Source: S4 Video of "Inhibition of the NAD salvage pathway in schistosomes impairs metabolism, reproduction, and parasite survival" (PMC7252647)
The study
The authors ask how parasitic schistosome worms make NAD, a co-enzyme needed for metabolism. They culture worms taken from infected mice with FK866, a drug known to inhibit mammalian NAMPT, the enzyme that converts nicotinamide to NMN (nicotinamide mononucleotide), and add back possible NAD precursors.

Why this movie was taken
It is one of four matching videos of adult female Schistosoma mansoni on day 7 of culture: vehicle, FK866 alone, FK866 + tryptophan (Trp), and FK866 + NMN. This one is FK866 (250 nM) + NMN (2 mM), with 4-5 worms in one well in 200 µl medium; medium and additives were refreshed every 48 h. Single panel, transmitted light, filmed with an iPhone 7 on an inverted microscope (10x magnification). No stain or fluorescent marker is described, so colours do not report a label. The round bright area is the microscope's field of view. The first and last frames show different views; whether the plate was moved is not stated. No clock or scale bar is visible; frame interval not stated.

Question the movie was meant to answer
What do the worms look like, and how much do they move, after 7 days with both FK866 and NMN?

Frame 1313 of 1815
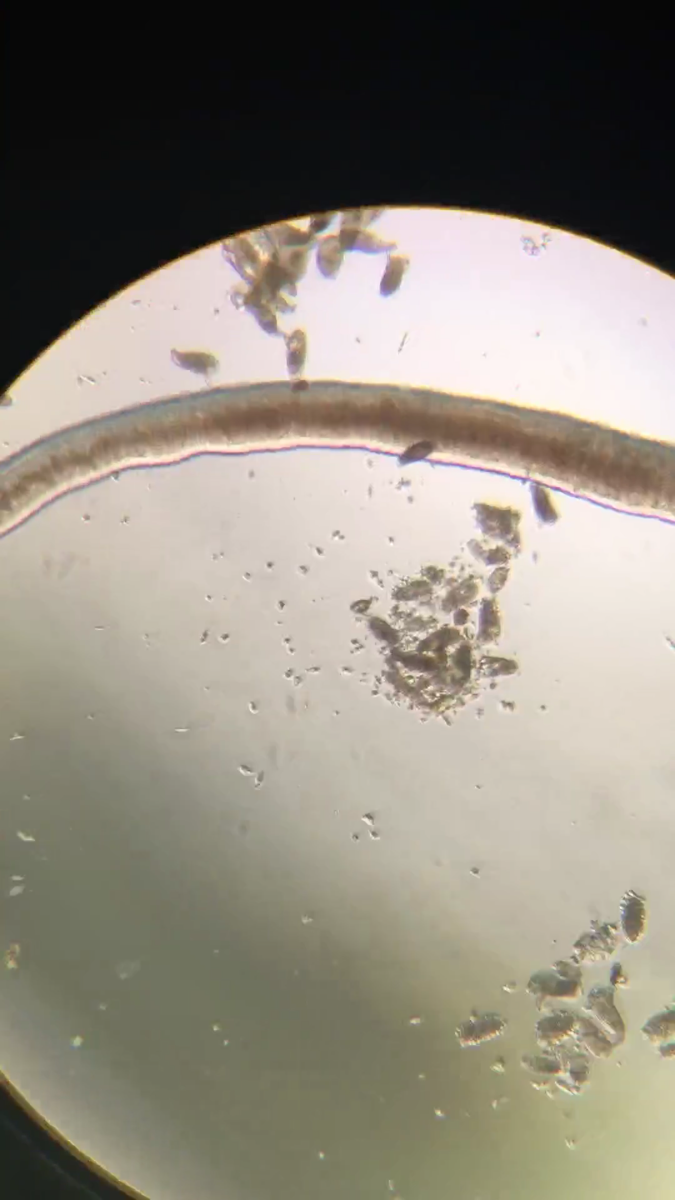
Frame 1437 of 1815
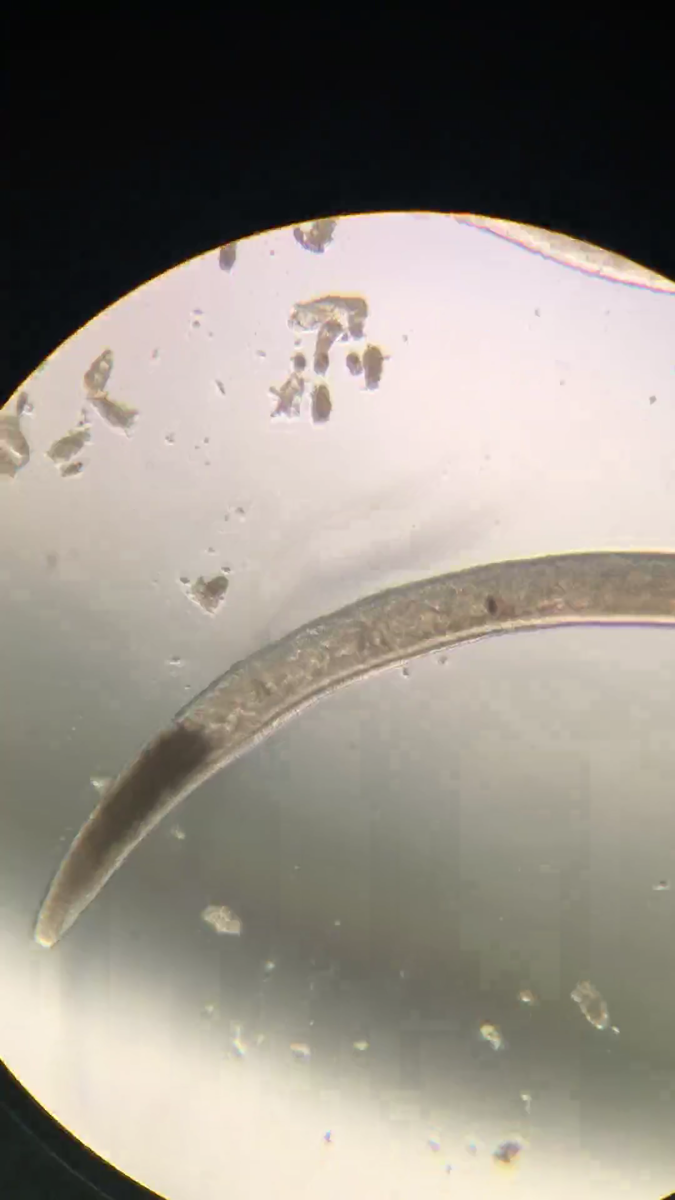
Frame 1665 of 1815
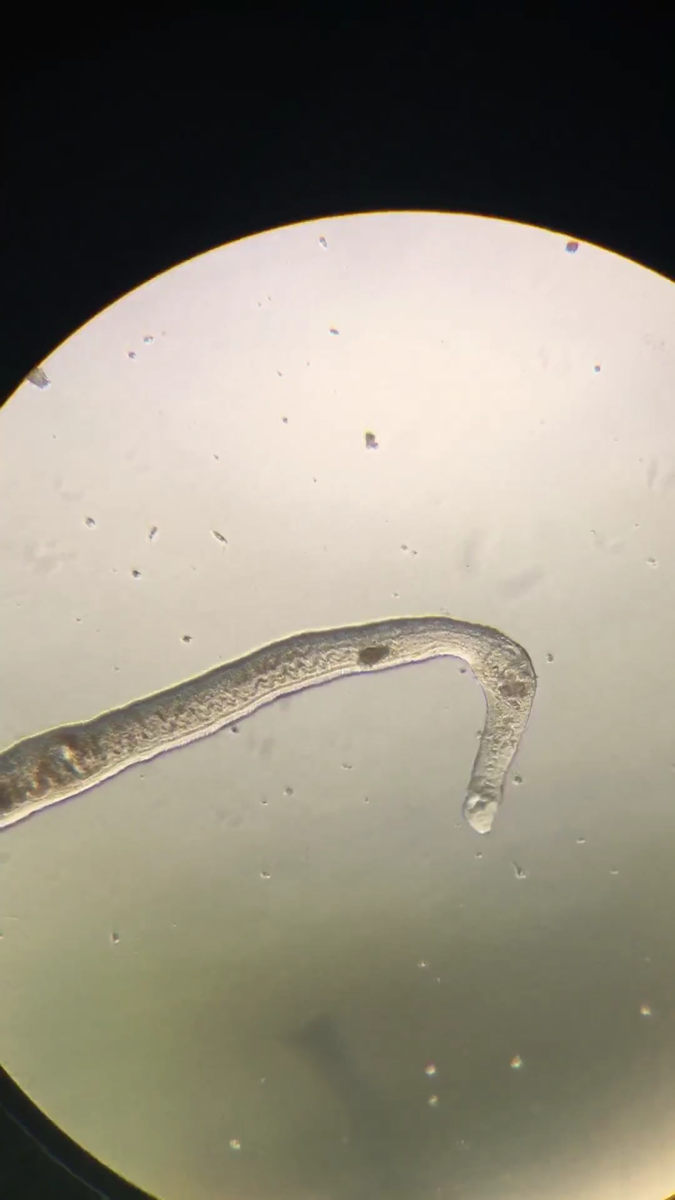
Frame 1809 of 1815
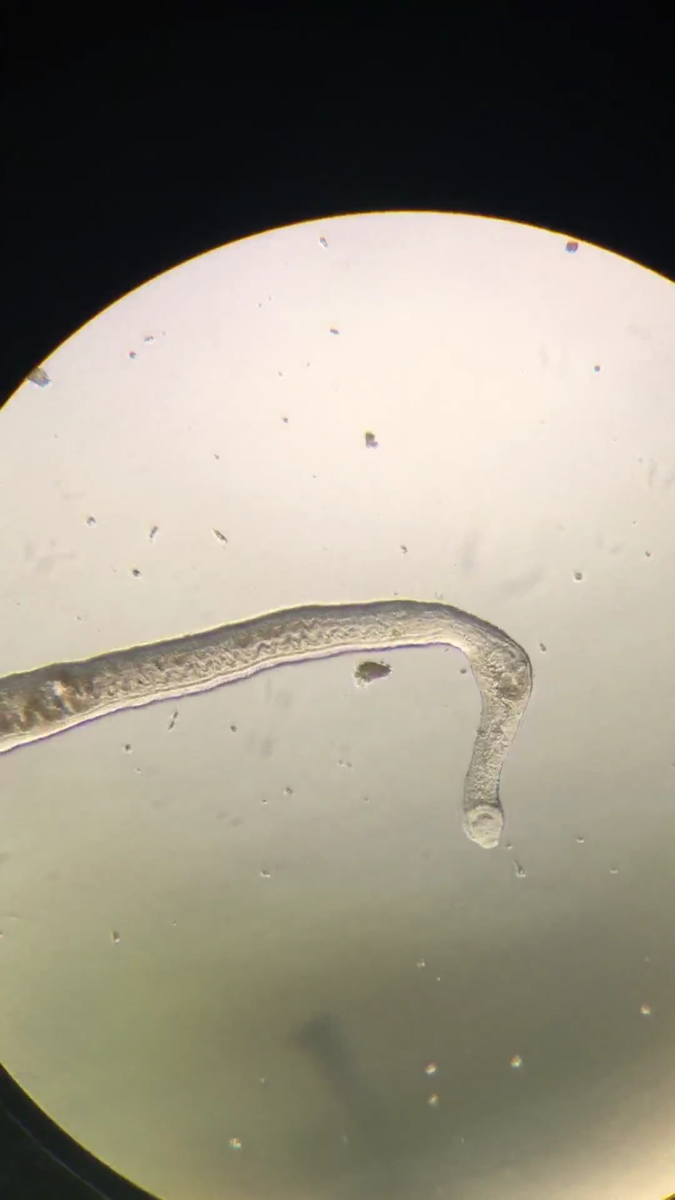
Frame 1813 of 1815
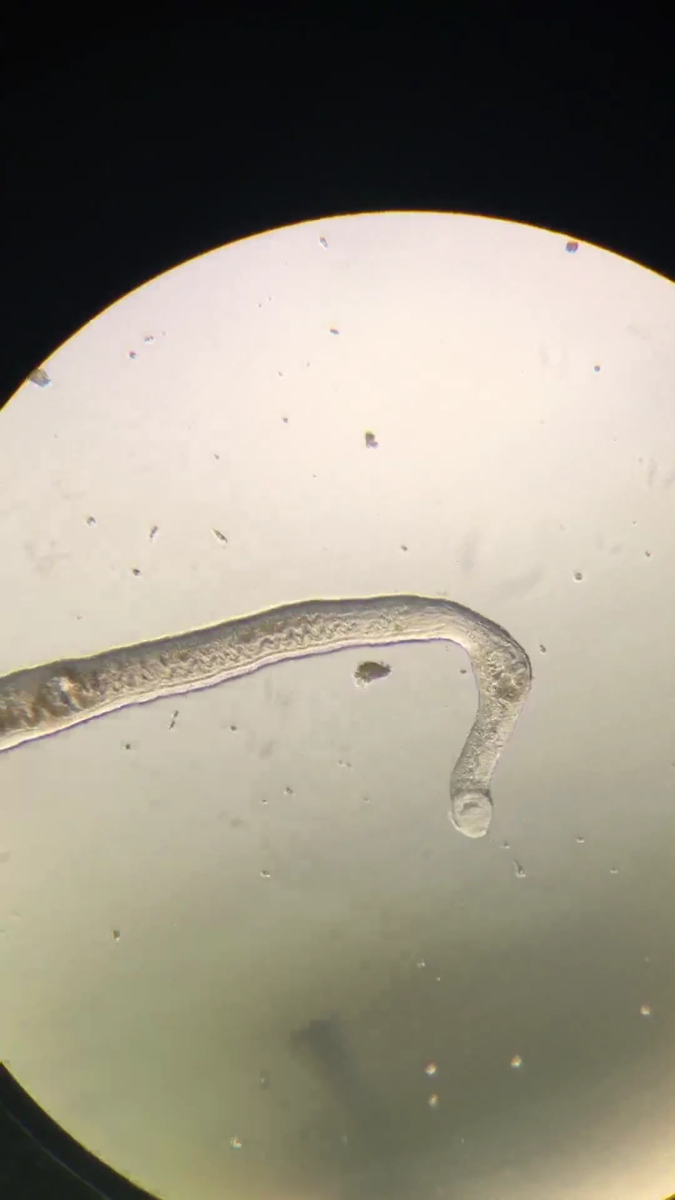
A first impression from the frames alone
The head and forebody swing about a nearly fixed pivot, possibly an attached ventral sucker. Seen: while the head folds to opposite sides, straightens and tucks again, the pigment patch keeps nearly the same place relative to fixed debris, within a fraction of a body width. The forebody behind it swings the opposite way by about a body width. Known: in schistosomes the ventral sucker lies close to the gut fork. Inference: the ventral sucker may be gripping the plastic, so that forebody bending turns the head and body about it like a lever. This qualifies the earlier summary, which found no attachment but considered mainly the oral sucker. A free, balanced S-bend could also leave a still node, so attachment is not shown.

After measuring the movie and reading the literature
Worm swings around its gripping ventral sucker
Two female blood flukes in one dish turned head and body around a round organ, probably the ventral sucker, that stayed nearly in place as if holding the dish, although the grip itself was not seen.

Schistosomes carry two suckers: one around the mouth and a ventral one a little further back, near the fork of the gut. The question was whether the worm at the end of this film swings its head around a fixed point, and whether that point is the ventral sucker holding on.

The limit comes first: no frame shows the sucker touching the plastic, and no test on this file can show it. Grip is an inference.

The near-fixed point is seen. From frame 1605 to 1813 the view is still, with reference debris moving less than one pixel. The pigment patch travels round an arc of 21 px radius with 3.2 px error. At its centre lies a ring with radiating folds that barely moves. Optical flow separately finds the slowest tissue there, 2.3 against 6.0 px per step. The head sweeps from side to side while the body swings the other way by about two body widths.

The ring's place and shape fit the ventral sucker, and a vehicle-treated worm shows that sucker in profile beside a similar dark patch. Its sucker is free, and the patch wanders 60 x 52 px in 80 frames.

I found the full swing in 2 worms, both in this well. One pivots on two visits, at sites about 70 px apart, which suggests letting go and holding again. Flow supports the second worm, 2.81 at the sucker against 6.73 around it, though its circle fit failed. The first worm's earlier visit is weaker by flow, 5.82 against 10.08. Of seven head clips judged, four have a still sucker region while the head swings and three do not. One of the four is a vehicle clip in which only the head swings. The FK866 and FK866+Trp films gave no usable test.

I put sucker grip in these worms at about 82%. A free bend with a chance node remains possible, since the rear of the worm is out of view. Cause, function and any effect of drug or NMN are untested.

The source paper measures whole-well motility and survival; in the text passages, figures and table checked I found no mention of sucker attachment. Grip is well known: earlier work scored ventral sucker attachment of adult males to culture plates. What is left as new is small: a measured swivel in two lone females. Side-on filming or gentle flow would settle whether the sucker holds.

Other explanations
1. Free, balanced S-bend with a node near the sucker (about 12%). For: hindbody is out of view; only 2 worms; weak flow contrast at the earlier visit. Against: node falls on the ring in the measured clip, recurs in a second worm, nearby body moves about two body widths, free-sucker worm wanders. Not excluded.
2. Spot held passively by debris, mucus or weight (about 5%). For: other worms carry debris at the head. Against: no debris at the ring in the main clip; tissue turns freely; the site changed between visits.
3. Stage or camera artefact (under 1%): debris still within 1 px.
Separately, whether FK866+NMN causes the behaviour cannot be judged: one well per treatment, and a vehicle clip also has a still sucker region.

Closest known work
Nearest: PMC4055629 (opened, passages), Ressurreicao 2014. It scores ventral sucker attachment of adult S. mansoni to the culture plate base; control males stayed attached for 24 h and only 5-7% detached by 96 h; kinase modulators caused detachment. Same: species, plate, ventral sucker grip. Differs: attachment counted in males, paired or not; the passages read do not give lone-female attachment or motion about the sucker. Left as new: a measured swivel about the sucker region in 2 lone females.
PMC3206467 (opened, passages): suckers serve attachment and feeding; general.
PMC3542114 (opened, passages): active PKA and nerve plexus in the ventral sucker of both sexes; no pivot in the passages read.
PMC4571110 (not opened, abstract opening): ventral sucker divides the trematode trunk into two regions.

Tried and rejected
Went against, or failed:
Integrated flow at the ring drifts 58 x 26 px; the images do not show that displacement, so it is not used as position.
A check registration jumps of 22-64 px at 1733-1753, probably the moving head; other debris windows stay still.
Dark-patch tracker slid along the body on the first visit and in the 1605-1813 rerun (range 161 px, jumped to the grain); those tracks are rejected, the earlier checked track kept.
First-visit circle fit: centre (80,206), rms 4.5 px; flow contrast weak.
Worm 2: circle fit gave radius 716 px, patch range 26 x 43 px, debris match falls to 0.91.
Mask column profile unreliable near the folded head; replaced by distance-transform axis.
First between-visit debris match used a wrong site; corrected in a check.
Vehicle 1349-1481: region slides as the body shortens. Main 357-429: no pivot seen.

